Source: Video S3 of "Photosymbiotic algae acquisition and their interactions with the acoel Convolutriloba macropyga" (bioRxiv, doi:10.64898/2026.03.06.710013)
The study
Adults of this worm carry green algae in their bodies, but sexually produced young hatch without them. The authors put lab-hatched juveniles together with cultured Tetraselmis (strain SAG 35.93, isolated from a related worm, C. longifissura) and study the juveniles and algae by light, confocal and electron microscopy.

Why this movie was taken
It is one of several recordings of live juveniles kept with algae, made to document their behaviour. The juveniles are first exposed within about 5 days of hatching. Live juveniles were filmed in colour on a Leica DM750 light microscope with an ICC50 W camera. There is no stain or fluorescent marker; colours are those of the transmitted-light image. It is a single panel with one juvenile in seawater containing Tetraselmis cells. The mouth is on the ventral side. The video has no caption; age, exposure time, frame interval and scale are not given, and no clock or scale bar is visible in the frames checked. About half the frames are duplicates.

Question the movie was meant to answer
How does a juvenile move and behave when algae are in the water, and what happens to the algae around it?

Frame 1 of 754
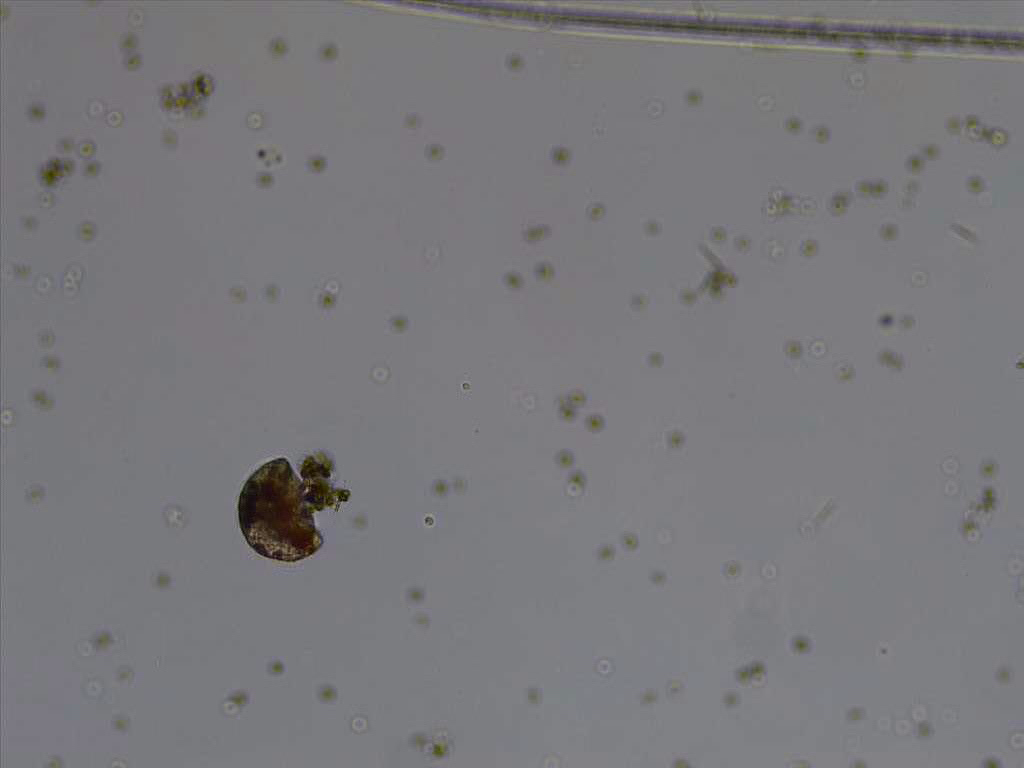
The juvenile acoel is curled into a C around a dense clump of algae, so this recording opens with animal and potential symbionts already in contact. Acoels generally glide on a ciliated epidermis, bend with body-wall muscles and secrete mucus from skin glands. Their mouth leads into digestive tissue without a permanent gut cavity, so swallowed cells pass directly into that tissue. Because sexually produced young of this species hatch without algae, each must acquire them from the water, most likely through the mouth. Free-living Tetraselmis is a walled cell that swims with four flagella.

The movie tests how the juvenile moves among these algae and whether it gathers, swallows, sheds or ignores them. The body's dense pigment is probably largely the host's own, and it hides any algae inside, so prior uptake cannot be judged. The clump lies in the concavity and projects outward. If that is the ventral side, it could be held at the mouth, stuck in mucus or being expelled; one frame cannot distinguish these. Most surrounding algae are single or in small groups, many out of the focal plane, but clusters also sit far from the worm, so aggregation does not require its present contact.

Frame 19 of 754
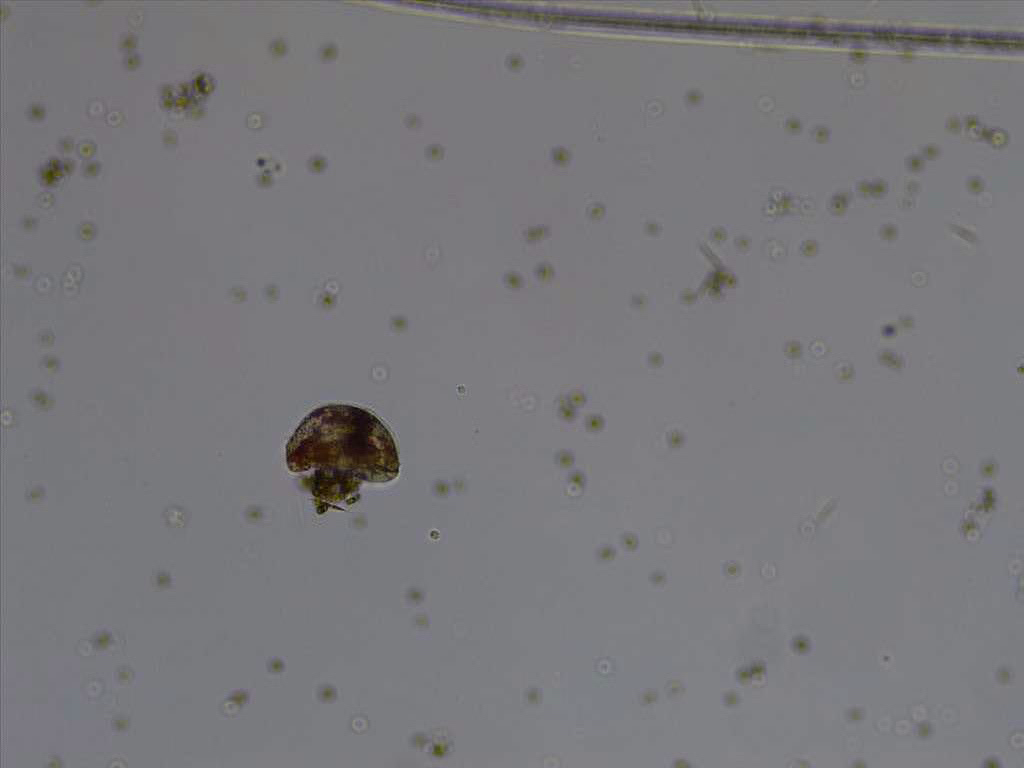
The juvenile pivots clockwise by roughly a quarter turn and shifts less than a body length, most of the turning coming mid-interval and little at the end. It stays curled throughout, so the likely motor is its ciliated epidermis: cilia beating over a bent body would give turning rather than straight gliding, with body-wall muscle holding the curl.

The algal clump turns with the animal and remains in its concavity, along with a needle-like particle. The clump is therefore physically held, by mucus, the folded body or the mouth, and does not merely lie beside the worm. It now sits closer and more compactly against the body, but tilt could produce this and no cells are seen entering.

Most surrounding algae keep their positions, so they are not swimming and are probably settled. A single blurred alga hidden by the worm at the start is left behind as it turns, so passing over an alga does not always collect it, though this cell lies out of the worm's focal plane and probably at another depth.

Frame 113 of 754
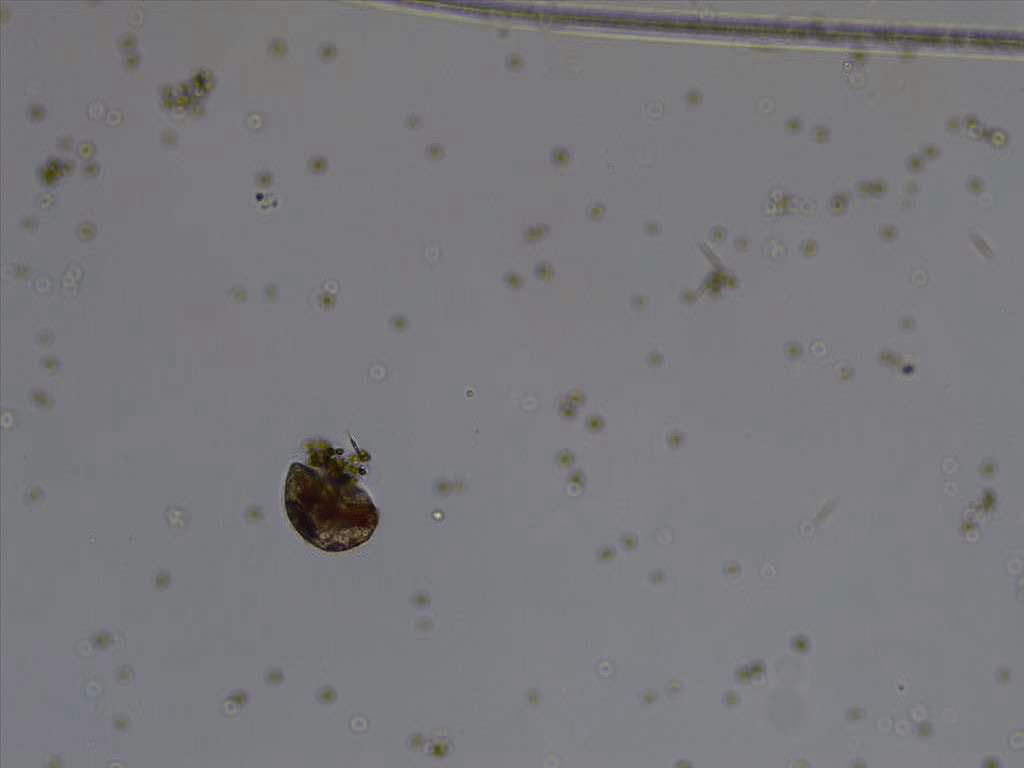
The juvenile has settled into steady circling, completing about one and a half clockwise turns at a fairly even pace with almost no net travel. Its body orbits close around the algal clump, concavity facing inward, so the clump stays near the pivot. A sustained muscular curl, with cilia driving the bent body along an arc, would explain this; drag from the clump may tighten the turn. The beating cilia themselves are not resolved.

The clump and its needle stay attached through every turn, strengthening the case for mucus or a grip at the mouth. Its exposure waxes and wanes with each turn: it is nearly hidden once, then projects again as before. The apparent compaction noted earlier was therefore probably tilt, and no net uptake or shedding is visible. A small particle beside the worm swings back and forth with its passes, showing local stirring, while most algae barely move. Circling here is not visibly gathering more algae.

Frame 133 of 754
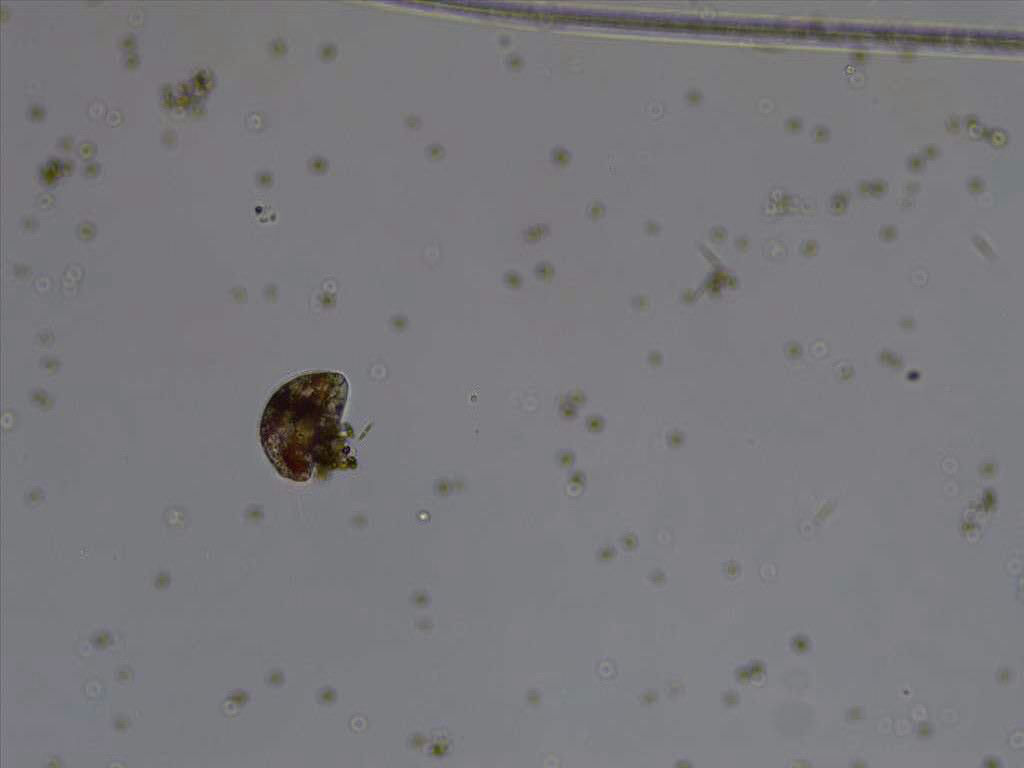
The juvenile continues its clockwise circling, turning about another quarter turn while its body swings around the algal clump. It also appears to roll: the pigment pattern changes, the body looks fuller and less notched mid-interval, and the C-shaped notch returns at the end. Cilia driving a body held in a curl by muscle could give this combined turn and tilt, although some relaxing and re-bending of the muscles would look similar.

The clump passes almost wholly behind or beneath the body, with only a few cells and the needle projecting, and then reappears in the concavity. Its disappearance is therefore concealment, not swallowing. The needle turns with the clump in the same sense as the worm, as expected if mucus or the mouth grips it.

A blurred algal cell is uncovered where the body had been and stays put. It probably lies at another depth, so the worm can pass across it without collecting it.

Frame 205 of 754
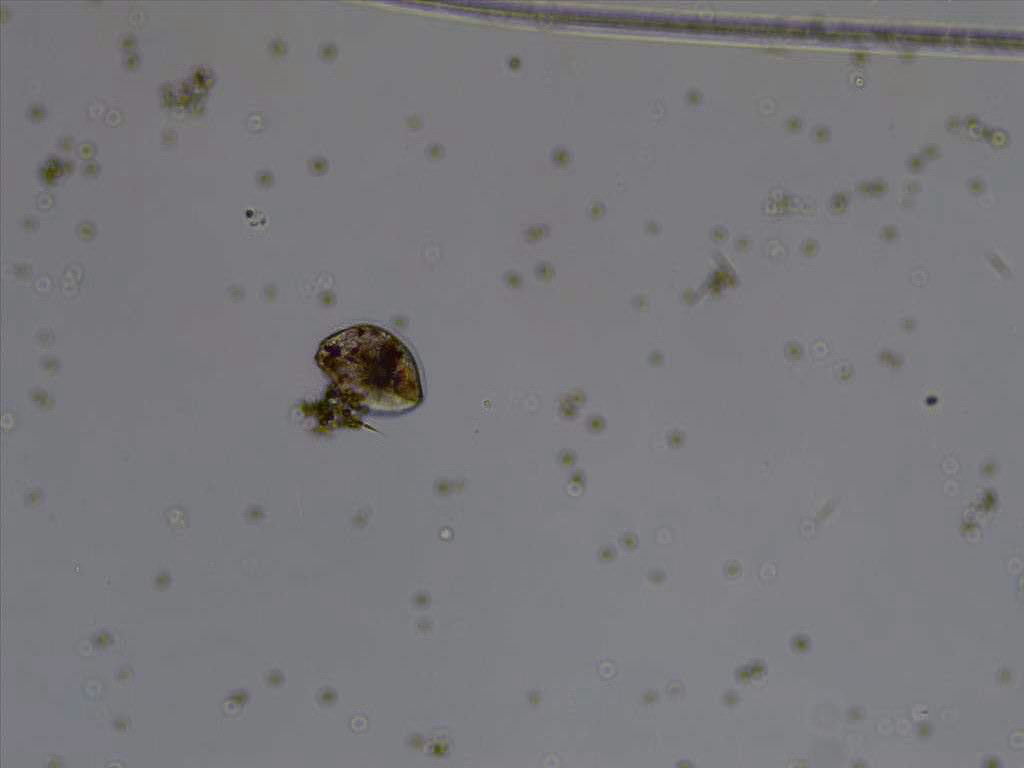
The juvenile keeps circling clockwise at a steady pace, completing about one and a quarter turns while drifting only a fraction of a body length. Its outline, pigment pattern and clump exposure recur at nearly the same point in successive turns, so the roll is locked to the turning. A body held in a fixed curl and driven by cilia about a tilted axis would produce this. The muscular re-bending I suggested earlier now seems less necessary, though a rhythm matched to each turn remains possible.

The algal clump swings out farthest mid-turn, joined to the concavity by only a narrow part, then slips almost out of sight before re-emerging with its needle. That favours local attachment, by a mucus strand or at the mouth, over grip by the whole folded body. At matching orientations the clump looks similar in size, so there is no clear sign of swallowing, shedding or gathering. A nearby rounded cell is covered and uncovered without moving, while most other algae stay put.

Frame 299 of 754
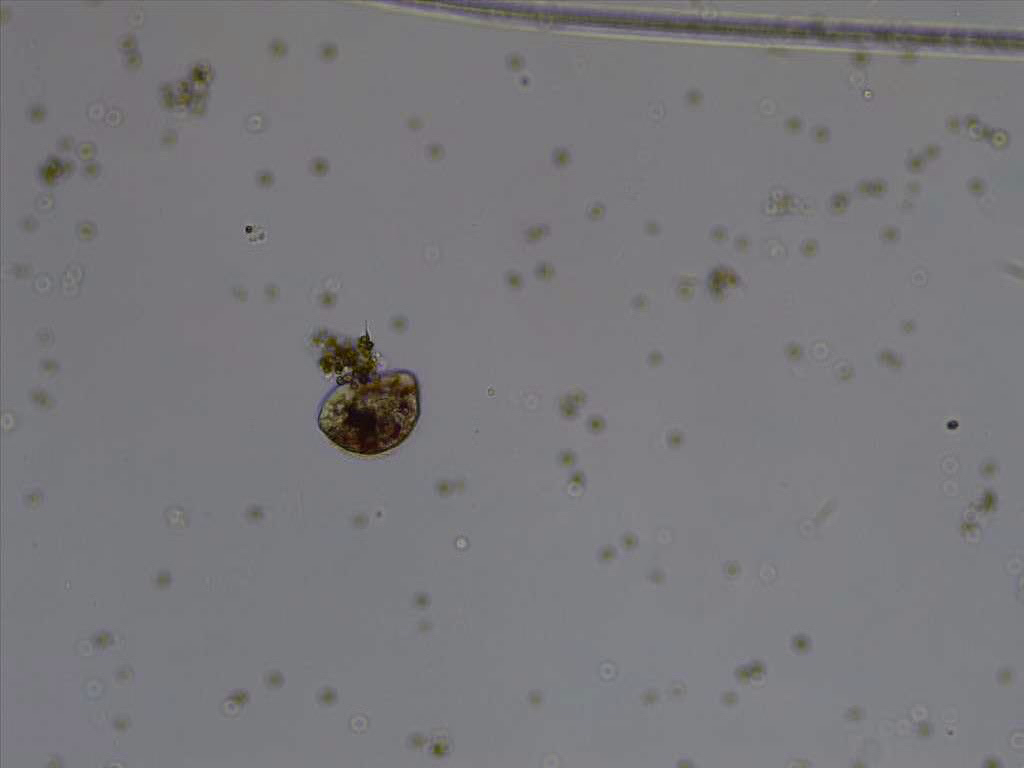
The juvenile keeps circling clockwise, making roughly one and a third more turns around almost the same spot. Its notch opens toward the algal clump, closes from view as the body rolls into a full oval, and opens again, as expected if cilia are driving a fixed muscular curl about a tilted axis. This circling carries the juvenile to no new algae.

The clump is hidden during the roll, then re-emerges from the notch by a narrow base, with individual rounded algae now easier to make out. The needle stays with these cells, so the clump itself is cohesive, probably through mucus from the worm, the algae or both. Its size looks similar at matching orientations, so feeding or shedding remains unproven.

Away from the worm, several small particles drift slowly in roughly the same direction, probably in a weak current, while most algae hold position. This strengthens the view that those algae are settled or stuck down, whereas the worm's clump is being carried.

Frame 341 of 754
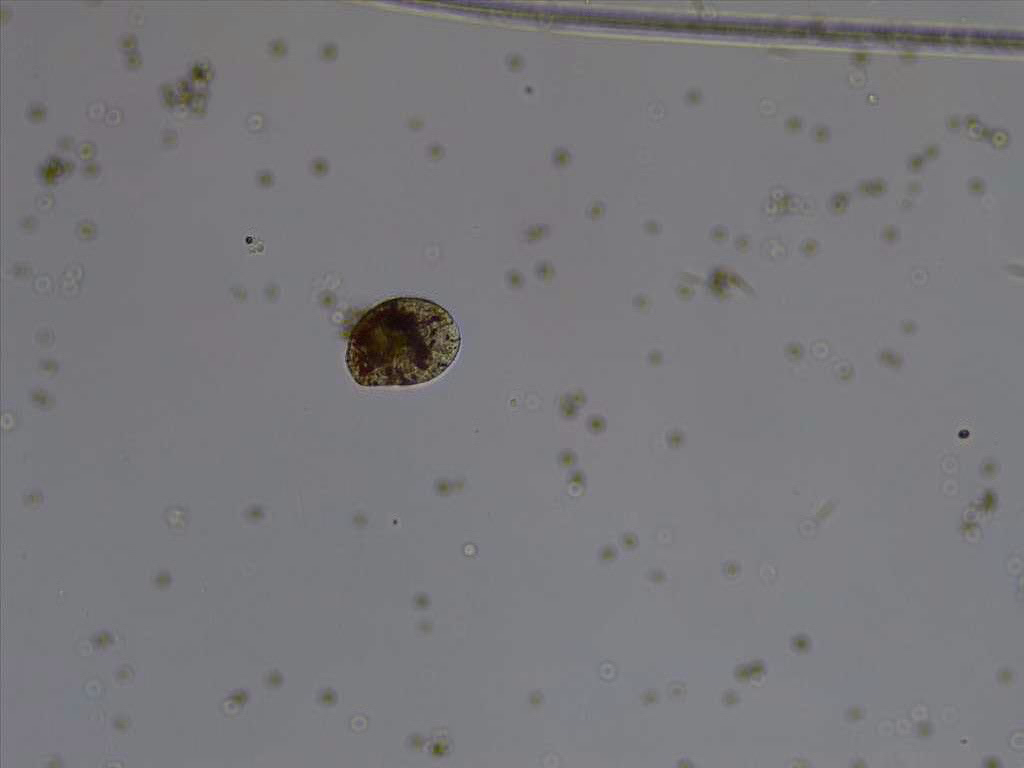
The juvenile keeps circling clockwise, making roughly another half turn after a brief slow start. Its body swings from one side of the algal clump to the other and rolls from a notched profile into a full oval. This fits cilia driving a fixed curl about a tilted axis, with no new posture needed.

The clump turns along with the worm, its needle swinging through about a quarter turn before the body covers both. Only a blurred fringe of algae then shows at one edge while the body outline stays sharp, so the clump probably lies at a different depth, above or below the animal. Its disappearance is again best read as concealment, not swallowing. A yellowish patch now shows amid the dark pigment; it could be the hidden clump seen through thin tissue, host pigment or internal algae, and this view cannot separate them.

Loose particles keep drifting slowly while most algae stay put, so the worm's circling still gathers no visible new cells.

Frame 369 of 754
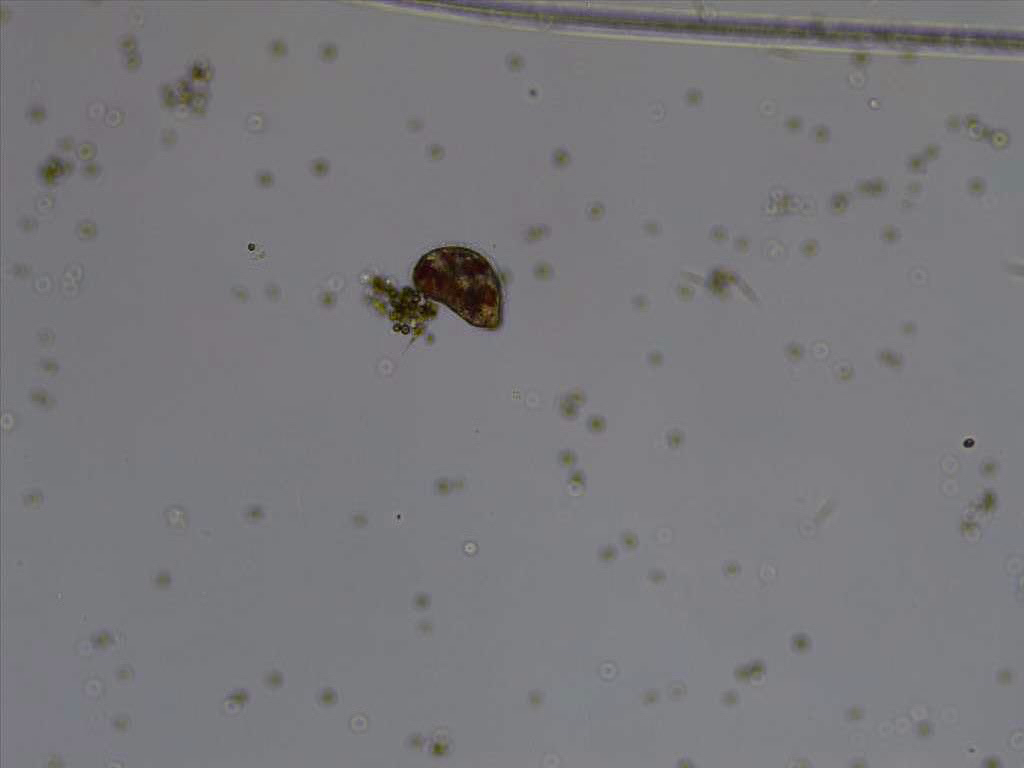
The juvenile rolls from full oval to notched bean and slides roughly half a body length, but its clockwise turning nearly stalls. From about frame 353 the worm and its exposed algal clump keep their orientation to within a few degrees, whereas earlier in the movie it turned about 35 degrees in six frames. The curl is kept and a faint fringe along the convex side is probably cilia, so the animal is still being propelled; altered beating or drag from the clump could have turned circling into sideways travel.

The clump comes out from behind the body and ends almost fully exposed, touching the worm only near one lip of the notch. Its cells and needle travel with the worm past stationary settled algae, so the clump is being towed. One outlying alga, separated from the clump by a clear gap, moves the same way, as expected if it is tied by mucus or carried in the worm's wake. A narrow mucus link or a hold at the mouth would explain the towing; the wide exposure resembles earlier mid-turn views, so it does not show release.

The yellowish patch disappears as the clump emerges, but the roll also presents a different body face, so overlap by the clump, host tissue and internal algae all remain possible. The clump's persistence confirms that hiding was not swallowing, but loss of a few cells would go unnoticed.

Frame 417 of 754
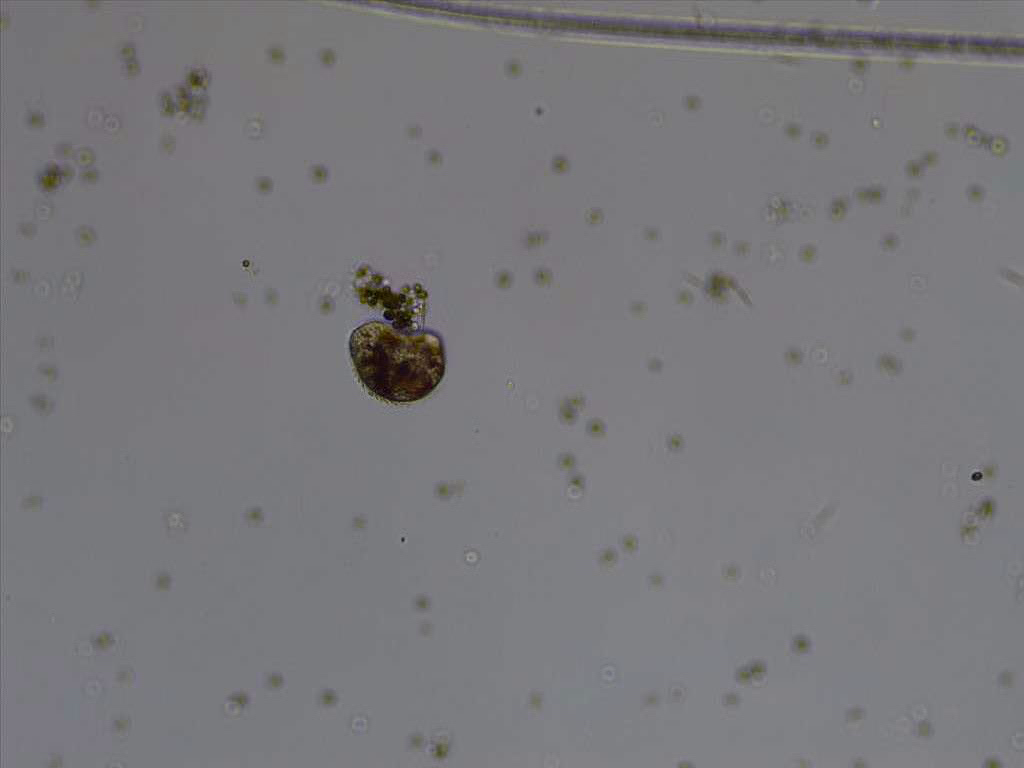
The juvenile resumes turning and swings about another quarter turn clockwise around its algal clump, travelling roughly one body length while the clump shifts much less, so the clump lies near the pivot again. The body rolls as it goes, from narrow bean to broad face to notched oval, still consistent with a fixed curl driven by cilia. The turn is slower than before: the revolution that includes it takes about 100 frames, against about 60 earlier. A fine fringe along the convex edge supports a ciliated surface, although no beat is resolved.

The clump reorients with the worm and ends at the notch on a base only a few cells wide, which favours a local hold by mucus or at the mouth, with no cells seen passing in. The outlying alga that had been moving with the clump comes to lie against its edge by about frame 383 and then stays with it. This could be a cell newly gathered, but a cell already tied by mucus would look the same as the clump tilts. A settled alga partly hidden beside the body is uncovered in place, so it was not collected.

The rolling body shows paler, granular, yellowish tissue while the clump is outside it, so host tissue or pigment can produce such patches without an overlapping clump; internal algae remain unresolved.

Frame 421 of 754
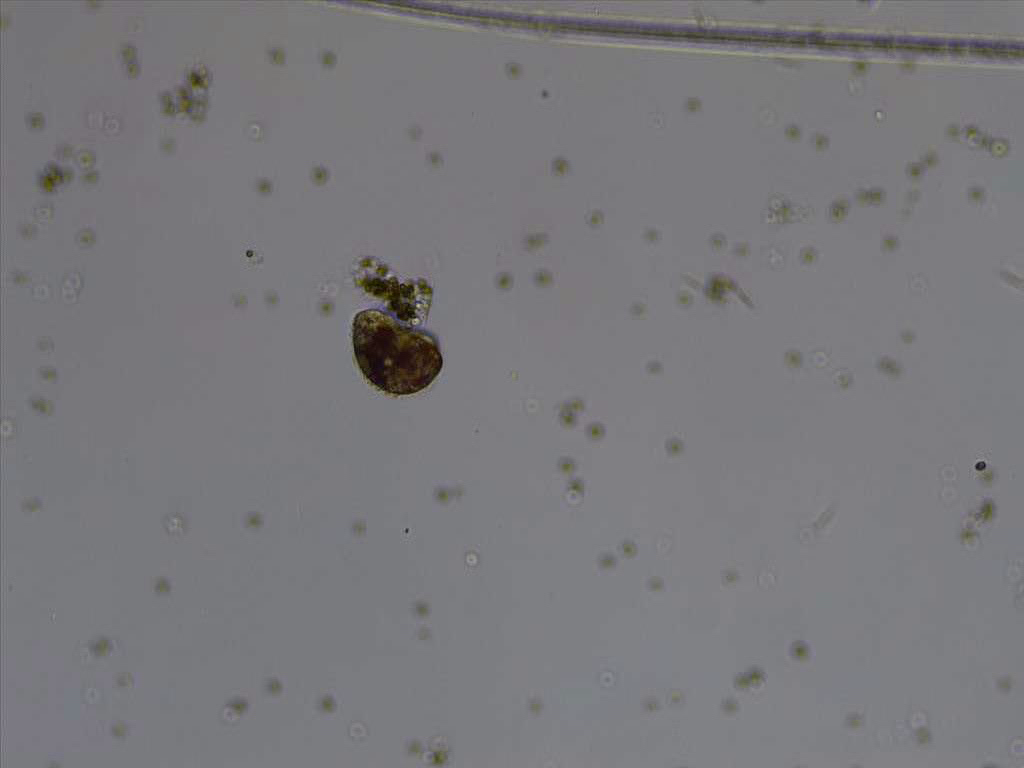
The juvenile continues its slow clockwise turn over this short interval, while its broad face rolls into a narrower, oblique bean. The roll accounts for most of the change: its outline tips by perhaps 20 degrees, but its surface pattern turns by less than about 10 degrees and the algal clump hardly turns at all. The pale, granular tissue beside the notch passes out of view and darker pigmented tissue takes its place, so a different body face is showing. Pigment would not plausibly be lost this fast. A small pale spot appears within the dark body, but this view cannot tell a gap in the pigment from an internal structure.

The clump keeps its narrow base at the notch, again favouring a local hold by mucus or at the mouth. No cells are seen entering or leaving.

The worm's displacement is confounded by motion of the preparation: settled algae and the nearby fibre jump back and forth with it from frame to frame. Once that shared jolt is discounted, the worm has moved by less than about a tenth of its length, mainly as part of its own turn and roll. The jolting is also a possible mechanical stimulus, though the animal neither stops nor visibly contracts here.

